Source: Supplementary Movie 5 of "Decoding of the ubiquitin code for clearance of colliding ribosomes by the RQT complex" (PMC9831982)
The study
The authors work with purified budding yeast proteins on the RQT complex (the helicase Slh1 with accessory proteins Cue3 and Rqt4), which acts on collided ribosomes. They combine binding and ribosome-splitting assays with high-speed atomic force microscopy (HS-AFM).

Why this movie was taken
It shows Rqt4 on its own, without Slh1 or Cue3, as a reference for assigning parts in movies of the assembled complexes. There are no cells and no fluorescent markers: a fine tip scans protein lying on mica in buffer at room temperature. Colour presumably shows height, as is usual in AFM (dark low, bright high). Single panel. A title card reads 'Rqt4, Frame rate: 10 fps', i.e. about 0.1 s per image; a clock at top left reads 11 s at the end. No scale bar is visible in the two frames seen, and no scale is given for this movie. Horizontal streaks can be scanning artefacts.

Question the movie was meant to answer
What does Rqt4 alone look like on the surface, and does its shape or position change over time?

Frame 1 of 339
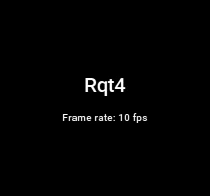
Rqt4 is one of the two accessory proteins of the yeast RQT complex, and here it is isolated from its partners. From other work, when a ribosome stalls and the next one runs into it, the E3 ligase Hel2 recognises the collision and builds K63-linked ubiquitin chains on the small-subunit protein uS10. RQT then acts on the stalled leading ribosome, where Slh1 uses ATP to drive the subunits apart. That frees the mRNA and passes the nascent chain to quality control. Cue3 carries a ubiquitin-binding CUE domain and Rqt4 a zinc-finger domain, so both probably help Slh1 find or engage ubiquitinated ribosomes.

Rqt4 is a modest protein of roughly 60 kDa, far smaller than Slh1 at over 200 kDa. Alone on mica it should form a small feature, and any flexible segments may appear as low, shifting extensions. With no ribosome, ubiquitin or Slh1 named here, motion would reflect thermal flexibility, diffusion on the mica or pushing by the tip, not ribosome splitting. Imaging at about 0.1 s per frame can follow slow rearrangements but will blur faster ones.

No molecule is visible yet: this frame only names Rqt4 and the scan rate, so its shape, oligomeric state and mobility remain open.

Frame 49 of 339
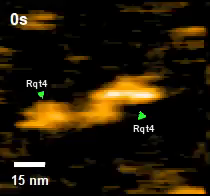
Rqt4 now appears on the mica as an elongated assembly. The authors mark two Rqt4 molecules, and a lower bridge joins their taller bodies. By the 15 nm scale bar, the assembly spans roughly 70 nm, with body centres about 40 nm apart. A compact 60 kDa protein would be only 5–6 nm across, so my earlier expectation of a small feature looks too simple. Tip broadening adds some width but probably cannot account for the whole length.

The bridge could be flexible, partly disordered chain linking two folded regions, which would make this a loose Rqt4 dimer. It could equally be two extended molecules that landed side by side, or further copies between them. The body at one end stands tallest, perhaps because it has more folded mass or is lifted off the surface. Its streaky top also suggests movement during the scan.

This is the first image, at 0 s, so whether the two stay joined is still open.

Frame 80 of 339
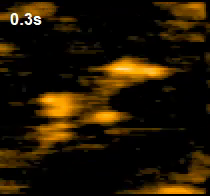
The Rqt4 assembly loosens, closes up and loosens again within 0.3 s, showing about four lobes where there had been one continuous ridge. By 0.1 s one pair lies at each end, so each Rqt4 may be two compact regions joined by a flexible chain. This revises my reading of the bridge: part of it was probably a lower lobe of the taller molecule.

At 0.2 s the assembly is nearly continuous again: the inner lobe has merged with its neighbour's body into one low bar beneath the tall ridge, and the far end lobe hangs on a thin stalk. By 0.3 s four lobes are back, but the tall lobe now lies about 26 nm from the inner one, against 15 nm at 0.1 s, with faint, broken material between. Because the tall lobe moves away while the inner one barely shifts, drift alone cannot explain the stretch. The merger also means that the inner lobe cannot be assigned to one molecule with certainty.

Thermal motion of a disordered linker, with parts sticking to and leaving the mica, would fit; tip pushing could contribute. Four separate molecules remain possible. A rigid dimer looks less likely, but the ends remain near each other, so a loose association is still open.

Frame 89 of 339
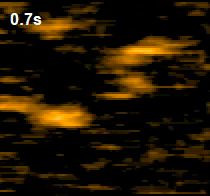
The low link between the two Rqt4 bodies thins until a gap shows, so whatever joins them is slender rather than a rigid, close-packed interface. At 0.4 s low material still joins their neighbouring lobes. It narrows to a thread at 0.5 s and a partial strand at 0.6 s, and by 0.7 s there is a gap of roughly 10 nm. The thread runs close to the scan direction, so some of it may be streaking, but its appearance in successive scans suggests extended chain or a weak contact letting go.

The gap does not prove that the molecules have separated. In other HS-AFM work a fully disordered chain stands only about 0.5 nm high (PMC9776203), and here the lowest heights are shown as bare background, so a chain could still cross it unseen.

Each molecule also rearranges. The stretched one draws its two main lobes back to about 17 nm apart, with low material between them forming a hook, as a flexible linker would allow. The other exchanges its paired lobes for one compact body with an arm pointing away from its neighbour. That arm may be its second lobe swung around, or another molecule at the field's edge.

Without partners or ribosomes, thermal motion and changing mica contacts probably drive this, perhaps helped by the tip.

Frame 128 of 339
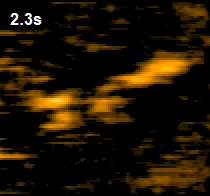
The two Rqt4 molecules lose and regain a visible link several times, so they behave as a weakly or flexibly connected pair. The gap widens to about 18 nm at 0.9 s, low material reaches across it at 1.0 s, and the bodies form one chain at 1.1 s. They are about 8 nm apart at 1.2 s, touching at 1.3 s and apart again at 1.4 s. A low strand roughly 20 nm long crosses most of the gap at 1.5 s; broad contact follows at 1.6 s, a patchy strand at 1.7 s and a thicker link at 2.0 s. By 2.2 s a gap of about 8 nm is open, and at 2.3 s an intermediate lobe sits between the molecules with only thin contacts on either side.

Such quick returns fit a tether that is often too low or mobile to register, although two weakly sticking molecules held near each other by the mica would look similar. The intermediate lobe could be a swinging tethered segment of either one.

One molecule draws out into a clear dumbbell, its lobe centres about 24 nm apart at 1.7 s and 15 nm at 2.3 s. Repeated stretching and recoil strengthens the case for folded lobes on a flexible linker, a shape also seen by HS-AFM in other partly disordered proteins (PMC9776203). Thermal motion and mica contacts probably drive it.

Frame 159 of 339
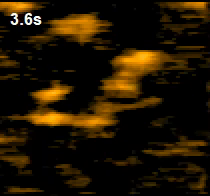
The two Rqt4 molecules stay in contact or nearly so for this whole 1.3 s, so the link between them can persist, although its form keeps changing. They share a thick ridge at 2.5 s, are joined only by a thin strand at 2.9 s and a narrow neck at 3.2 s, and form a curved chain at 3.6 s.

One molecule keeps its two-lobed form while bending. The other goes from a loop with a low centre at 2.9 s, through a tall, compact body at 3.0 s and a long bar at 3.2 s, to a broad mass at 3.4 s, then opens into lobes on thin connections with a side arm. Such fast reversals fit flexible chain better than stable folding states.

My two-lobes-per-molecule model may be too simple. An end lobe is attached to the looping molecule at 2.4 s, lies about 10 nm away at 2.5 s, is attached again at 2.6 s, stands apart at 2.7 s and is no longer distinct at 2.9 s. Leaving and returning to the same side on alternate scans favours a lobe on a linker that is sometimes too low to register. A third Rqt4 touching and leaving remains possible, since other particles drift nearby.

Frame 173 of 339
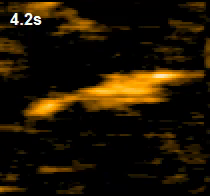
The Rqt4 molecules stay in loose contact while their lobes regroup within about 0.1 s, as expected for folded parts on flexible chain. At 3.8 s five lobes are distinct, one more than two two-lobed molecules can supply. From other work, Rqt4 is predicted to carry several folded parts, including a PWI-like domain at its N-terminus, the zinc finger and a winged-helix-like domain, and most of it is too flexible to see by cryo-EM even when bound to the ribosome (PMC9938168). Two molecules could therefore supply five lobes, although a third Rqt4 is not excluded.

One end pair fuses into a flat bar at 3.9 s, packs into a single taller body at 4.0 s, then spreads again at 4.1 s. The lobes probably stack or lift briefly off the mica. Meanwhile the lobe between the molecules swings out of line by 4.1 s, yet faint material still runs between its former neighbours, so it is not the only possible bridge.

At 4.2 s that lobe is no longer separate. A broad mass fills the middle, perhaps including it, and a narrow strand ties this to one remaining end lobe. Thermal motion and shifting mica contacts remain the likeliest drivers, though tip pushing could contribute to the stretched outline.

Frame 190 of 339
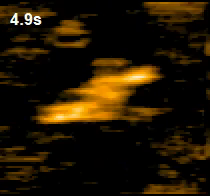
The Rqt4 assembly gathers into a taller, more compact form and opens again within about 0.2 s, then stays joined and more tightly packed. At 4.3 s its length drops by roughly a third while the middle rises sharply, suggesting that lobes stack or lift off the mica rather than leave. By 4.4 s they are laid out again as a chain, with only a faint link to one end lobe. Such fast recoil fits flexible tethers, though a lobe briefly carried by the tip could exaggerate the height.

From 4.6 s that end lobe lies against a broad central mass, and low arms extend from the other side. At 4.7 s a separate low piece sits beside the centre; by 4.9 s faint material joins it to the assembly. It could be a tethered segment whose linker is too low or mobile to register, or another Rqt4 arriving, so lobe number still cannot give the number of molecules.

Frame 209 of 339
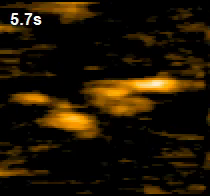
The Rqt4 molecules pack tightly, then open out so that a gap shows again at 5.6-5.7 s, after more than two seconds without a clear break. The assembly is a continuous ridge at 5.0 s. By 5.2 s it is two compact bodies, barely in contact, with low arms trailing from them. It re-forms a three-lobed chain at 5.4 s and draws into two masses lying against each other at 5.5 s.

At 5.6 s this packed form has unrolled into low, narrow bars lying side by side, with only weak contacts between them. At 5.7 s a gap of about 5 nm divides two groups, and a faint strand still points from one toward the other, so low chain may yet connect them. One group is a dumbbell with a low neck, as expected for two folded lobes on a flexible linker. The other pairs a tall, stretched lobe with a lower, hooked mass that could be its own chain and second lobe, or another Rqt4. Lobes may also have swapped neighbours while packed, so molecular identities are no longer certain.

Lobes probably stick to the mica, release and recoil thermally; tip pushing could exaggerate the long, scan-aligned bar.

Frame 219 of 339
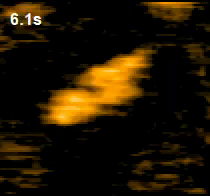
The Rqt4 groups regain contact within about 0.1 s, so the gap at 5.7 s lasted a single scan. Either a weak contact re-formed or a tether below the visible range drew them back. At 5.8 s low material joins the two groups, and the former dumbbell has drawn its lobes into one compact body. At 6.0 s the link thins to a narrow, scan-aligned contact that may be partly streaking. By 6.1 s the groups are broadly joined, with a notch still marking the boundary.

The stretched group recoils over several scans. Its long tall end shortens, and at 5.9 s it sends a low arm back toward its neighbour, leaving a small hollow where the two groups meet. It then folds into stacked-looking lobes with a curved arm, which is pulled in by 6.1 s. The assembly is now about a third shorter than at 5.7 s, yet without the tall peak, so lobes probably pack side by side on the mica rather than lifting as at 4.3 s. Flexible linkers and changing surface contacts would explain this; a specific Rqt4–Rqt4 interface remains unproven.

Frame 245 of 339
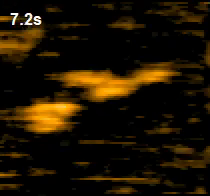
The Rqt4 molecules pack tightly, with tall peaks that appear and vanish from scan to scan, and then stretch out until a gap of about 5 nm shows at 7.2 s. At 6.2 s only low, patchy material lies between the two groups, and at 6.3 s the assembly closes into a ring-like outline around a low centre. At 6.4 s it is compact and very tall, with its flattest, brightest top since 4.3 s; by 6.5 s it is a lower, bent chain with a short arm curling from one end. Tall spots return at 6.6-6.7 s, the mass lies broad and flatter at 6.8 s, and one side is tall again at 6.9 s.

Because the peak moves between different parts of the assembly within 0.1-0.2 s, lobes probably stack or lift off the mica locally. A rise of the whole image would not shift the peak in this way, although the tip could still exaggerate a loosely held lobe.

The groups pull out from 7.0 s, touch narrowly at 7.1 s and are visibly apart at 7.2 s, with a faint patch near the gap that may be low chain. One group ends as a compact body, while the other opens into a V-shaped chain of about three lobes. That chain could hold a third segment per Rqt4, a swapped lobe or another molecule.

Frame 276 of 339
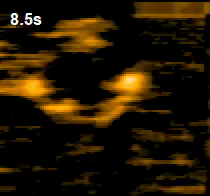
The Rqt4 molecules lose and regain a visible link several times within 1.3 s, so the connection remains weak or too slender to register steadily. A branched chain already closes the gap at 7.3 s and still does at 7.4 s. At 7.5 s one group draws into a very tall, compact body. Gaps of about 6-7 nm then show at 7.6 and 7.7 s, a low strand nearly spans the space at 7.8 s, and similar gaps return at 7.9 and 8.0 s.

The other group also unpacks: it is a compact body at 7.9 s and by 8.0 s has unrolled into a long, hooked band reaching the edge of the field, beside its V-shaped neighbour. Such quick unpacking suits flexible linkers, though a particle at the edge could add length.

Contact returns at 8.1 s, and the chain is nearly straight at 8.2 s before bending into a U by 8.5 s. Each arm then carries a tall end body and a lower segment, with a thin strand joining the arms. This fits two unequal parts per Rqt4, but lobes may have swapped. A separate low particle lingers nearby late in this period, possibly another Rqt4 diffusing, so a third molecule joining earlier remains plausible.

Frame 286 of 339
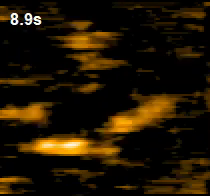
The Rqt4 molecules exchange material or contacts within 0.1 s steps and end in a looser state, linked only by low, patchy material. At 8.6 s the two inner segments merge into one continuous bar while both tall end bodies pull nearly free of it. By 8.7 s one group shows two tall lobes pressed together, tied by a band to a broader, lower neighbour. At 8.8 s that pair fuses into one elongated body, and the link between the groups fades to a faint neck.

By 8.9 s the height has switched: the fused body stretches out and lowers, while the other group's inner segment becomes the tallest part, with two peaks. This undercuts my reading of tall end bodies and lower inner segments as unequal parts, since height probably tracks stacking or lifting off the mica.

That group's end piece now lies apart, either a lobe on an unresolved linker or a separate Rqt4. Part of the assembly's shared shift may be drift, but drift cannot explain the regrouping.

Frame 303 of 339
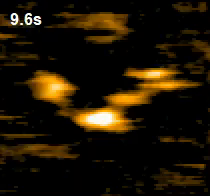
The Rqt4 molecules tighten from patchy contact into a V-shaped chain around a very tall centre, so the loose state at 8.9 s was brief. At 9.0 s low material links the inner parts, but at 9.1 s the two groups are bars almost parted. They are joined again at 9.2 s and form a stepped chain by 9.3 s. The centre then rises sharply at 9.5 s and is still tall at 9.6 s, while low material beside it at 9.3 s is no longer separate. Probably lobes and loose chain gather and stack there, perhaps lifting off the mica.

The end piece that lay apart at 8.9 s is linked by patchy material at 9.0 and 9.2 s and by a low strand at 9.6 s, when it is more compact and taller. That favours a tethered lobe over a separate Rqt4, though a weakly bound third molecule remains possible. The opposite arm ends in two narrow bars, either two lobes or one that moved during the scan.

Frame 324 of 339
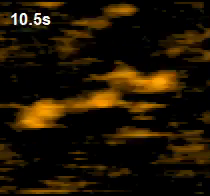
The Rqt4 molecules unpack from their tall cluster, briefly show a gap, and then lie out as a lower, extended chain. Thin strands still join the parts at 9.7 s, but at 9.8 s the assembly reads as three compact bodies, one of them about 5 nm from the tall centre. The three bodies lie closer at 9.9 s with the centre still tall. The centre flattens by 10.0 s as low strands reappear, which fits lobes that were stacked or lifted settling onto the mica.

One group then changes form in about 0.1 s steps: it spreads into a broad, low mass at 10.2 s, becomes a narrow, slanted rod on a thin neck at 10.3 s, and by 10.5 s shows two lobes with a dimmer middle. Thermal rearrangement of lobes on flexible chain would explain such reversals, with possible help from the tip.

The opposite end piece is joined to the centre by a continuous band at 10.5 s, further favouring a tethered lobe, though a bound third Rqt4 would look similar. Height falls across the whole assembly, so a change in tip or feedback may contribute. Low pieces nearby could be loose chain or other particles.

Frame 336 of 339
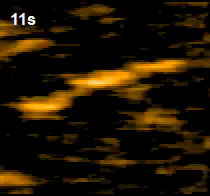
The Rqt4 molecules stay laid out as a chain to the end of the movie, while one end piece briefly loses its visible link and regains it. That piece lies apart from the rest at 10.7 and 10.8 s, is bridged by a low neck at 10.9 s, and belongs to a stepped, three-part chain by 11 s. Its quick return to nearly the same place fits a tethered lobe on a linker too low or mobile to register, though a weakly bound third Rqt4 would behave similarly.

A low, broad arm branches from the middle at 10.6 s and shrinks to a stub by 10.7 s. At 10.9 s a stub and a separate low piece face each other across a gap. They could be disordered chain or another Rqt4 touching and leaving.

The tallest spot moves from the far end to the centre by 11 s, so lobes probably still stack or lift locally. Alone, Rqt4 thus looks flexible and loosely associating, with its oligomeric state unresolved.

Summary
Rqt4 is an accessory protein of the RQT complex. From other work, Slh1 uses ATP to split stalled, ubiquitinated ribosomes, and Rqt4 and Cue3 bind the K63-linked ubiquitin chains that mark them (PMC12583759). Here Rqt4 is alone on mica, so ribosome splitting is not being observed.

At 0 s the authors place two Rqt4 labels on an elongated assembly about 70 nm long. It resolves into lobes by 0.1 s, and a gap opens at 0.7 s and closes by 1.1 s. The visible link is lost and regained many more times: gaps of roughly 5-15 nm show around 1.2, 1.4, 1.8, 2.2, 5.7, 7.2, 7.6-8.0 and 9.8 s. None of the gaps lasts more than about 0.4 s, while from 4.8 to 5.5 s the assembly is one continuous body. It bends into a U at 8.5 s, gathers around tall spots at 4.3, 6.4-6.9 and 9.5 s, and lies as a three-part chain at 11 s. Folded lobes on flexible linkers, moved by thermal motion and changing mica contacts, probably explain this. Tip pushing is possible but less likely to dominate, since other HS-AFM work found little tip effect on disordered chains (PMC9776203).

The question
The movie answers this largely. Rqt4 alone looks like a string: compact lobes joined by low, thin or patchy material. Its shape clearly changes within 0.1–0.3 s: compare the chain at 2.3 s, the two groups at 5.7 s, the U at 8.5 s and the stepped chain at 11 s. Lobes shift by tens of nanometres relative to one another, yet the assembly stays in roughly the same area. Some shared displacement may be drift. Cue3 alone, in the authors' companion movie, keeps one compact, tapered outline, so this restlessness is not common to every protein imaged this way.

The movie does not settle the outline of one Rqt4, its number of lobes or its oligomeric state. In the authors' Slh1/Rqt4 movie the Rqt4 string reaches roughly 30-35 nm from Slh1, so two end to end would fit the length here, but a third molecule may be bound. Only one assembly is followed, with low particles and streaks around it.

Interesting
First, the two groups repeatedly lose and regain a visible link. This could be weak self-association, confinement by the mica, or a continuous chain too low to register: a disordered chain is only about 0.5 nm high (PMC9776203), and the Slh1-bound Rqt4 string also looks briefly detached and then returns. I am confident of the contacts, but not that the gaps are true dissociation, nor of a specific interface. Mass photometry or analytical ultracentrifugation across concentrations would test self-association.

Second, lobes separate and return, and end pieces lose and regain their links (2.4–2.7, 10.7–10.9 s). Disordered linkers could give Rqt4 a long reach for ubiquitin. Flexibility is likely, and most of Rqt4 is also too mobile to see in cryo-EM of ribosome-bound RQT (PMC9938168); the reach function is a guess here. Linker deletions or shortening, followed by HS-AFM, ubiquitin binding and splitting assays, would test both.

Third, the assembly becomes tall and compact, then flattens again, sometimes on alternate scans (4.3, 6.4–6.9, 9.5–10.0 s). Lobes may stack, or lift off the mica; confidence is low because the tip or feedback could contribute. Repeating at lower force and on other surfaces, with single-molecule FRET in solution, would separate these.

